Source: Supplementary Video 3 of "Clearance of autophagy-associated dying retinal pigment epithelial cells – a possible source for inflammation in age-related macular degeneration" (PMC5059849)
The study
The authors treat human retinal pigment epithelial (RPE) cells, either the ARPE-19 line or primary cells, with hydrogen peroxide (1 mM, 2 h) without serum to induce autophagy-associated cell death. They then study how these cells interact with phagocytes in culture, with or without the glucocorticoid triamcinolone, as a model related to age-related macular degeneration.

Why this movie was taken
The text cites Videos 3 and 4 together for the triamcinolone condition, in which phagocytes are pre-treated (1 µM, 48 h) before co-culture. By the time-lapse methods, human monocyte-derived macrophages are stained with CMTMR (orange-red) and dying RPE cells with CFDA-SE (green), mixed 2:1; the wording leaves open which is which. Fluorescence is overlaid on a transmitted-light (PlasDIC) image, single panel. The caption is bare, so the exact RPE cell type (ARPE-19 or primary) is unsure. The methods state one image every 5 min for 24 h at 37 °C; the file has 140 frames and no clock, so its real span is unsure. Scale bar apparently 0.1 mm.

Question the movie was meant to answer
How do the triamcinolone-treated phagocytes and the dying RPE cells behave towards each other over time?

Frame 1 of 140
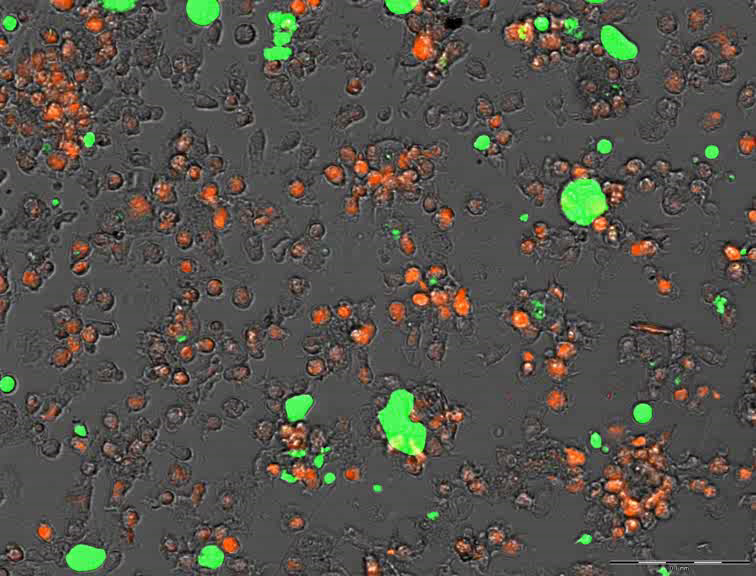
Two cell populations share this dish: human macrophages primed with the glucocorticoid triamcinolone, carrying CMTMR, and RPE cells dying after peroxide stress, carrying CFDA-SE, which is cleaved by esterases and then bound covalently to proteins, so it can follow RPE material into a phagocyte. A closely matching published protocol assigns the two dyes this way (PMC6412543). In the retina, RPE cells themselves clear shed photoreceptor tips; here they are the corpses. In other work, macrophages recognise dying cells through "eat-me" signals such as phosphatidylserine, and glucocorticoids raise the receptor MerTK and promote this clearance (PMC3123306). The movie tests how primed macrophages find, hold and dismantle RPE corpses.

Contact is already established at the start. Macrophages, about 12 µm across and unevenly loaded with CMTMR, gather in clusters, several pressed against RPE bodies; the largest round one is about 33 µm wide and a lobed one, perhaps more than one cell, about 46 by 34 µm. Other RPE bodies have few or no neighbours. The largest bodies far exceed a single macrophage, so clearing them probably needs several cells or piecemeal removal. Small CFDA-SE fragments also lie within macrophage groups; they could be engulfed pieces or debris stuck to the surface. Mixed signal at the edge of the lobed RPE body may be uptake or simply overlapping cells. Many cells show little CMTMR, so dye alone will undercount macrophages.

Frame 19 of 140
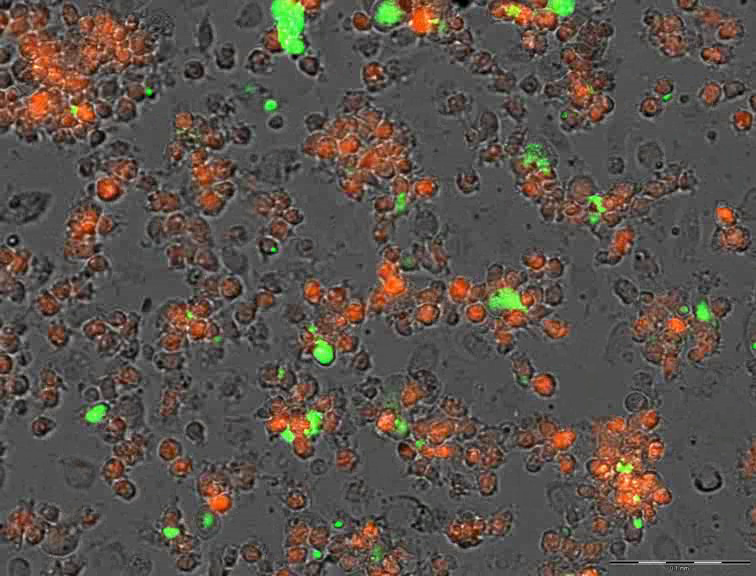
Many RPE corpses are bursting and losing their contents in these first 90 minutes (if frames are 5 minutes apart), and macrophages then move in on what remains. Bright CFDA-SE falls by about two thirds by frame 8, roughly 35 minutes. The lobed body, already touched by macrophages, is smooth at frame 3, ragged at frame 4 and almost unlabelled at frame 5. A round 13 µm corpse at the edge of a group is fully bright at frame 12 and empty of label at frame 13, while its outline still stands in transmitted light. An elongated corpse also dims inside its outline over frames 6 to 9. Ingestion would remove the outline too, so membrane failure with leakage of labelled protein explains these losses better; macrophage contact may have hastened it for the lobed body.

The largest round body shows the sequence. Its label shrinks within a wider rim from about frame 6 and falls sharply between frames 10 and 11; by frames 12 to 13 macrophages occupy the site, with CFDA-SE patches among them. Removal of pieces is therefore plausible, but mainly after lysis.

Scattered macrophages have meanwhile condensed into compact clusters, several holding RPE material. In one central group, a faint rounded body beside small fragments becomes a bright mass from frame 12, so a corpse has probably been drawn in or has turned into view. Attractants from dying cells and macrophage adhesion may both drive clustering.

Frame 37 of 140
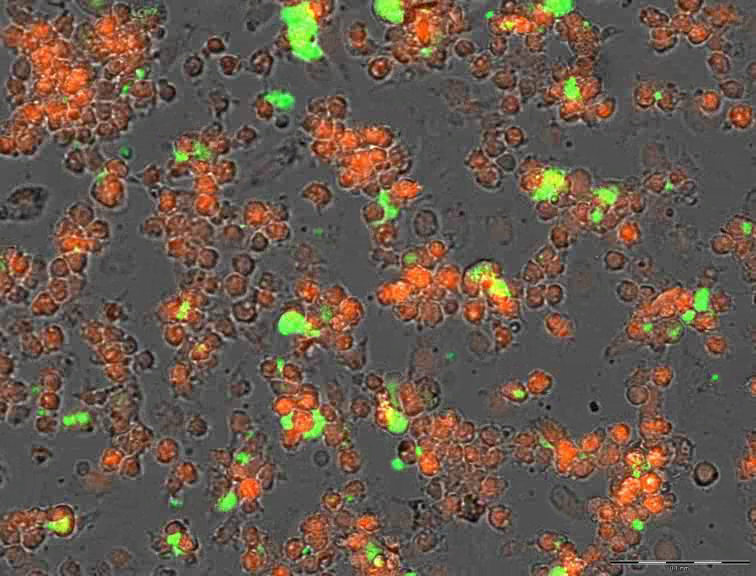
The macrophages are now holding RPE corpses without securing them, and the total amount of visible RPE label no longer falls. In the central group, one corpse swings in and out: it is a smooth round mass at frames 21 to 23, stands outside the group at frame 24 while a small piece stays between the macrophages, rejoins by frame 26, hangs out again at frames 27 to 29, and is back by frames 30 to 31. Such reversals, each within one or two intervals, fit a corpse tethered at one side and rolled by moving cells. By frames 34 to 37 granular CFDA-SE and mixed signal lie at this site, which could be partial cover by macrophages or the same corpse seen behind them.

Mixed signal appears in other groups from about frame 27 and persists, but CMTMR brightens in cells throughout the dish over the same period, so part of this is simply overlap becoming easier to see. In one macrophage pair, a small CFDA-SE spot stays with its cell as the pair shifts, which favours uptake or firm tethering over chance overlap.

A neighbouring smooth corpse looks mixed at frames 27 to 31, when it lies against its macrophages, and less so by frames 35 to 37. It becomes drawn out toward them but stays large, probably under traction. The slower pace than at the start suggests that intact, large corpses are hard to engulf.

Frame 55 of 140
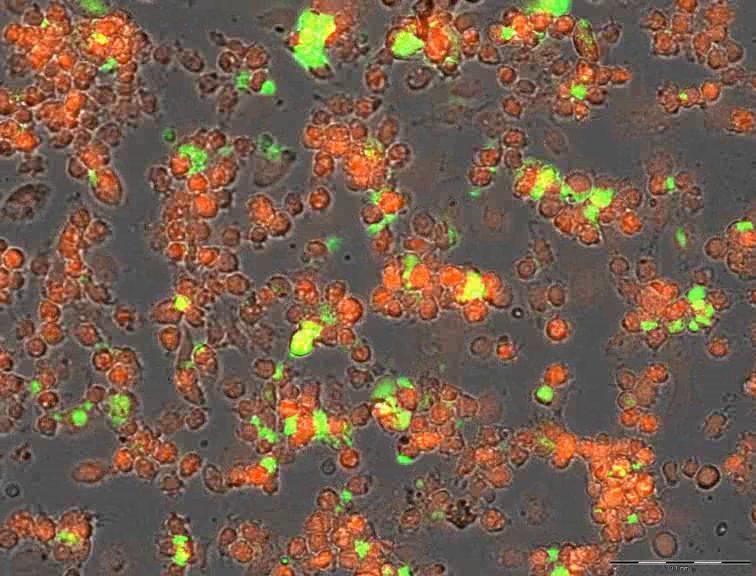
Macrophages keep rolling over and under RPE corpses, so label shifts between places more than it is lost. In the central group, the corpse is a broad cap at frame 40, mostly hidden at frame 41, partly exposed at frame 42, a thin crescent at frame 44, a compact mass at frame 45, nearly hidden at frame 47 and compact again from frame 49 to frame 55. Material that vanishes and returns within 5 to 10 minutes is being covered and uncovered, not broken up or digested. From frame 49 it overlaps CMTMR-bright cells steadily, which may mean closer enclosure, but tightly stacked cells would look the same.

The neighbouring smooth corpse makes the same point: its mixed signal, weaker at frames 35 to 37, returns strongly at frames 39 to 40, fades when it stands clear of the group at frames 43 to 46, then returns as the body lengthens. Macrophages probably crawl over and pull on it without firm enclosure. CMTMR is still brightening across the dish, which makes any overlap easier to see.

In the isolated pair, the small spot enlarges into a rounded CFDA-SE-rich body beside one macrophage. This weakens my uptake reading: the partner may be RPE material, or the view may have rotated. The large corpse near the upper edge persists despite contact, so clearance remains uneven.

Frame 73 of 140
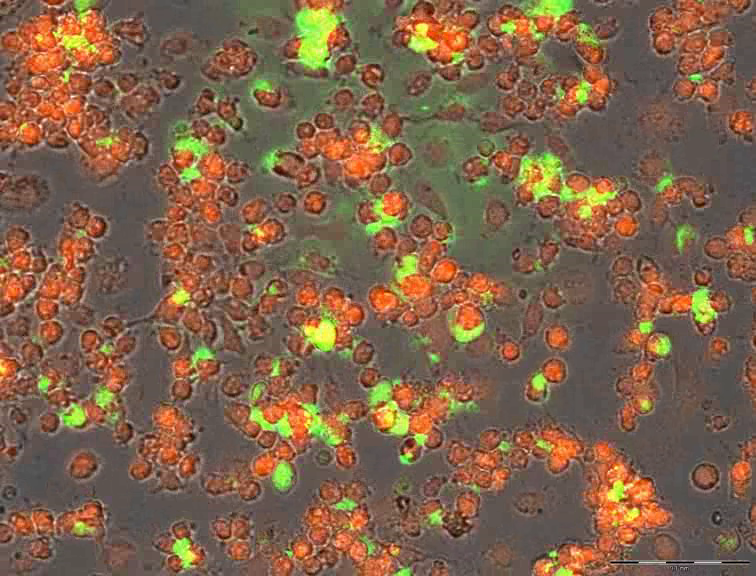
The macrophages hold several corpses at their surface, and these corpses stay whole. The elongated smooth corpse shortens into its macrophage group by frame 61. Its signal is strongly mixed to frame 73, yet its smooth outer border still faces open medium, so it is pressed against the group and overlapped by cells more than enclosed. In the isolated pair, CFDA-SE sits from about frame 60 as a patch between the bright macrophage and a weakly CMTMR-positive cell. The partner is therefore probably another macrophage, with RPE material held between the two or partly taken up.

The central corpse shifts away with a few macrophages. It shows a smooth, round outline about 20 µm wide at frame 71, and at frame 73 only a crescent remains visible around a CMTMR-bright cell lying over it. This argues against packing into phagosomes: an intact corpse, about twice as wide as most macrophages, is being rolled among them.

A diffuse CFDA-SE haze grows among the upper-central cells from about frame 61. Rounded cells stand out dark against it and it has no outline of its own, so labelled protein in the medium, from corpses that have leaked, fits better than a single out-of-focus corpse. CMTMR background rises across the dish as well, so brighter display or dye loss from both populations may contribute. The large upper corpse still persists.

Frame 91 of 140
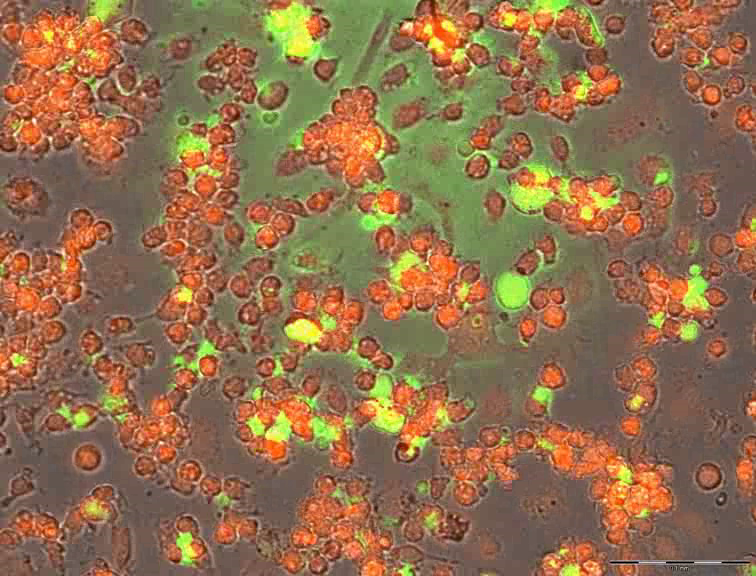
Macrophages keep gripping RPE corpses but often fail to keep them. The corpse that showed as a crescent at frame 73 can be followed: a smooth round body about 21 µm wide at frame 74, covered at frame 75, exposed at frame 76, bulging from the group at frame 78, covered again at frame 79, and free on the far side at frame 80. A small CFDA-SE patch stays among the macrophages. The corpse was therefore rolled and released largely whole, perhaps after losing a piece. It looks about 24 µm wide at frames 80 to 82 and about 26 µm by frame 91, so it is probably swelling as its membrane fails, although earlier cover by cells makes the starting size less sure.

The shortened corpse also escapes cover: it stands out as a smooth body at frames 79 to 85, then overlaps CMTMR again by frames 88 to 91. Repeated capture and slipping fits corpses too large for one macrophage, or too weakly tethered.

Meanwhile the upper-central macrophages compact into a tight rosette, probably through mutual adhesion. The haze now extends further. Its apparent borders run along flat, spread cells that look darker than their surroundings, so these cells probably exclude label lying in the medium or on the dish; thin RPE material remains possible.

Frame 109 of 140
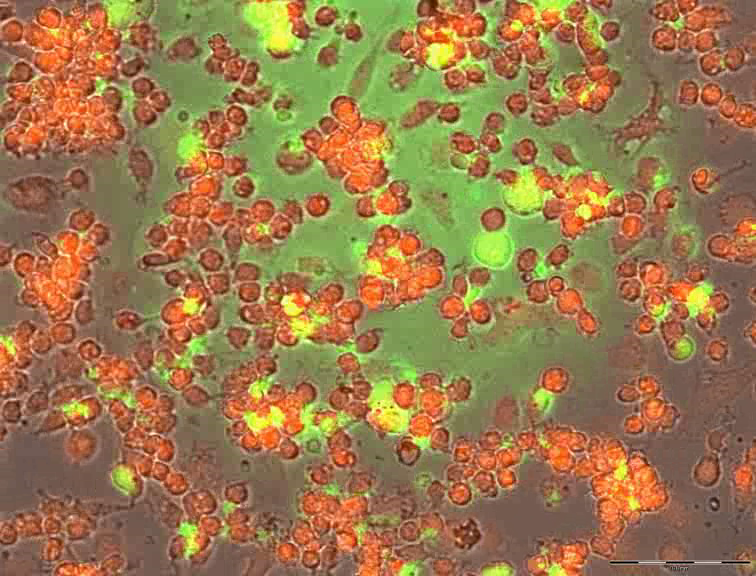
Macrophages continue to roll one corpse and fail to hold another. The smooth RPE body that had slipped in and out of its group is split by overlying cells at frame 96, stands whole again at the margin at frames 101 to 105, turns inward by frame 107, and at frame 109 shows only uneven patches among CMTMR-positive cells. One such view does not prove dismantling, because similar views earlier in this interval reverted to a whole body. The corpse is probably being partly covered, with biting possible but not shown.

The large free body attracts macrophages on both sides by frames 100 to 106, yet by frame 109 it has moved away with only one cell touching it. Small CFDA-SE pieces remain among the neighbouring macrophages: they may have nibbled it, but the pieces could come from elsewhere. The body's paler interior and brighter rim may reflect content loss from a failing membrane, or a focus change.

The haze brightens and spreads over several hundred micrometres with soft outer edges, and rounded cells remain dark against it. This supports released labelled protein over spread RPE cells, although a general brightening of both dye backgrounds adds to it.

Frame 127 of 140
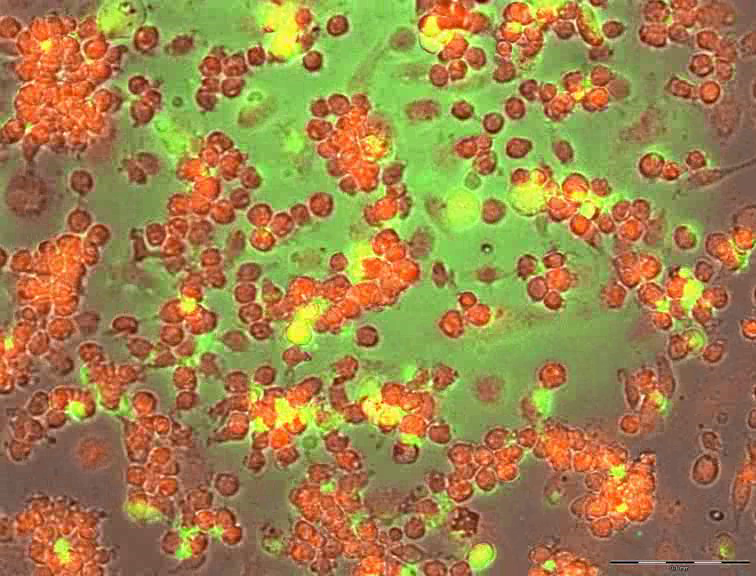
Macrophages are handling RPE material at very different speeds. Small CFDA-SE pieces held between single macrophages mostly fade over frames 112 to 118. That fits engulfment, but no clear label remains inside those cells, so leakage, detachment or masking by the haze is possible. Meanwhile one bright macrophage keeps the same RPE piece throughout, lodged between it and a dim partner cell, showing that holding need not lead promptly to ingestion.

In the central group, the corpse that looked patchy at frame 109 is a compact mass at frames 111 to 113. By frames 121 to 127 it is a smooth body again, with a crisp outline exposed at the margin, once the group has linked with its neighbour. The macrophages had covered it without dismantling it.

At the lower left of the field, a compact macrophage group carrying CFDA-SE material moves into view from about frame 116, and by frame 127 loosely spread macrophages have joined it in a rosette. The RPE material at its centre may be what the cells adhere around.

The large free body escapes capture, drifting beside another corpse by frames 120 to 121 and losing its crisp rim, with only one macrophage close by. Leakage or defocus could explain this. The haze brightens further, but this one body is unlikely to supply it all; label from many leaking corpses or a general brightening of the background are alternatives.

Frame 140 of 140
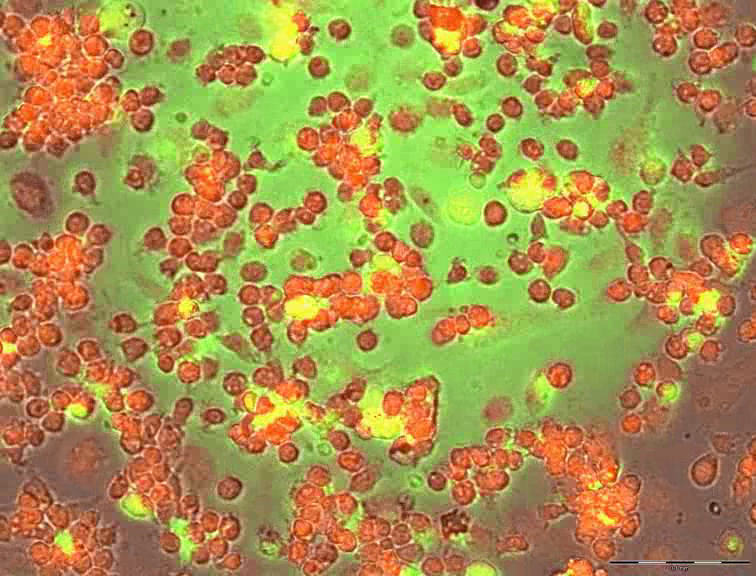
Macrophages end the movie still gripping RPE corpses, with no visible digestion. In the linked central group, the smooth corpse that lay exposed at frame 127 is drawn in by about frame 133, swings out again as a round body at frame 138, and lies along the group's margin with macrophages beside it at frame 140; a second patch ends up among neighbouring cells. Adhesion and cortical contraction probably draw the cells around cargo too large for one phagocyte, but the hold remains reversible.

The bright macrophage still touches its RPE piece, which becomes paler and more drawn out along the dim partner cell from about frame 133. No clear label appears inside the bright macrophage, so leakage, spreading or defocus is as plausible as nibbling.

The large free corpse remains uncaptured beside a macrophage, its contrast fading partly because the surrounding haze brightens further. Overall, these triamcinolone-primed macrophages gather, grip and roll corpses, but complete clearance is uneven. Without a matched untreated comparison, this movie cannot show how much triamcinolone contributes.

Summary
Macrophages clear dying cells by finding them, gripping them, engulfing what fits and digesting it. Here CMTMR most likely marks the triamcinolone-primed macrophages and CFDA-SE the dying RPE cells, as in a closely matching protocol (PMC6412543). Times assume 5-minute intervals, about 11.6 h in all.

In the first hour, several RPE corpses burst: bright CFDA-SE falls by about two thirds by frame 8, and some corpses lose their label while their outline remains (frames 6 to 13). Macrophages draw into clusters and settle on remnants (frames 11 to 19). After that, visible RPE label no longer falls. Macrophages grip and roll the remaining corpses, which swing out and back within one or two intervals (frames 24 to 31) and are alternately hidden and exposed (frames 40 to 49). One corpse is rolled through its group and released at frame 80 (6.6 h), then stays uncaptured. Its neighbour looks patchy at frame 109 but is smooth and whole again by frames 121 to 127, and still swings out at frame 138. Digestion is not evident. A CFDA-SE haze growing from about frame 61 increasingly obscures late losses.

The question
Partly answered. The macrophages associate with dying RPE cells persistently: they cluster around them, pull on them and roll them from about frame 20 to the end. The dying RPE cells either lyse early (frames 3 to 13) or persist as whole bodies that are repeatedly covered and uncovered (frames 24 to 138), one of which was never recaptured after frame 80. Ingestion of small pieces is plausible but unproven. Mixed signal is weak evidence, because it comes and goes with position over macrophages, and CMTMR brightens across the dish throughout. The movie cannot show that triamcinolone enhances or alters clearance without matched untreated macrophages. Related work found more uptake of dying RPE cells after the drug (PMC6412543).

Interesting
1. Some corpses lose all label in one or two intervals while their outline stays (frame 12 to 13; also frames 6 to 9). This suggests secondary necrosis ahead of phagocytosis, so label loss alone would overstate clearance. Confidence is high that these losses are not ingestion, moderate for membrane rupture. Propidium iodide, LDH release and corpses without macrophages would test it.

2. The CFDA-SE haze spreads across much of the field from frame 61 to 140, with cells dark against it. Leaking corpses may release labelled protein. Confidence is low: CMTMR background rises too, and other movies of the study show similar rises in both dyes, brightest mid-field in the parallel triamcinolone movie, so exposure, illumination or display scaling may contribute. Supernatant fluorescence and fixed-gain blank fields would test it.

3. Large corpses are held, rolled and lost repeatedly (frames 24 to 31, 71 to 80, 79 to 138), suggesting that size or weak tethering limits engulfment. Confidence is high for the slipping, low for its cause. Confocal tracking with a pH-sensitive corpse dye, sized targets and MerTK or actin inhibition would distinguish holding, biting and ingestion.

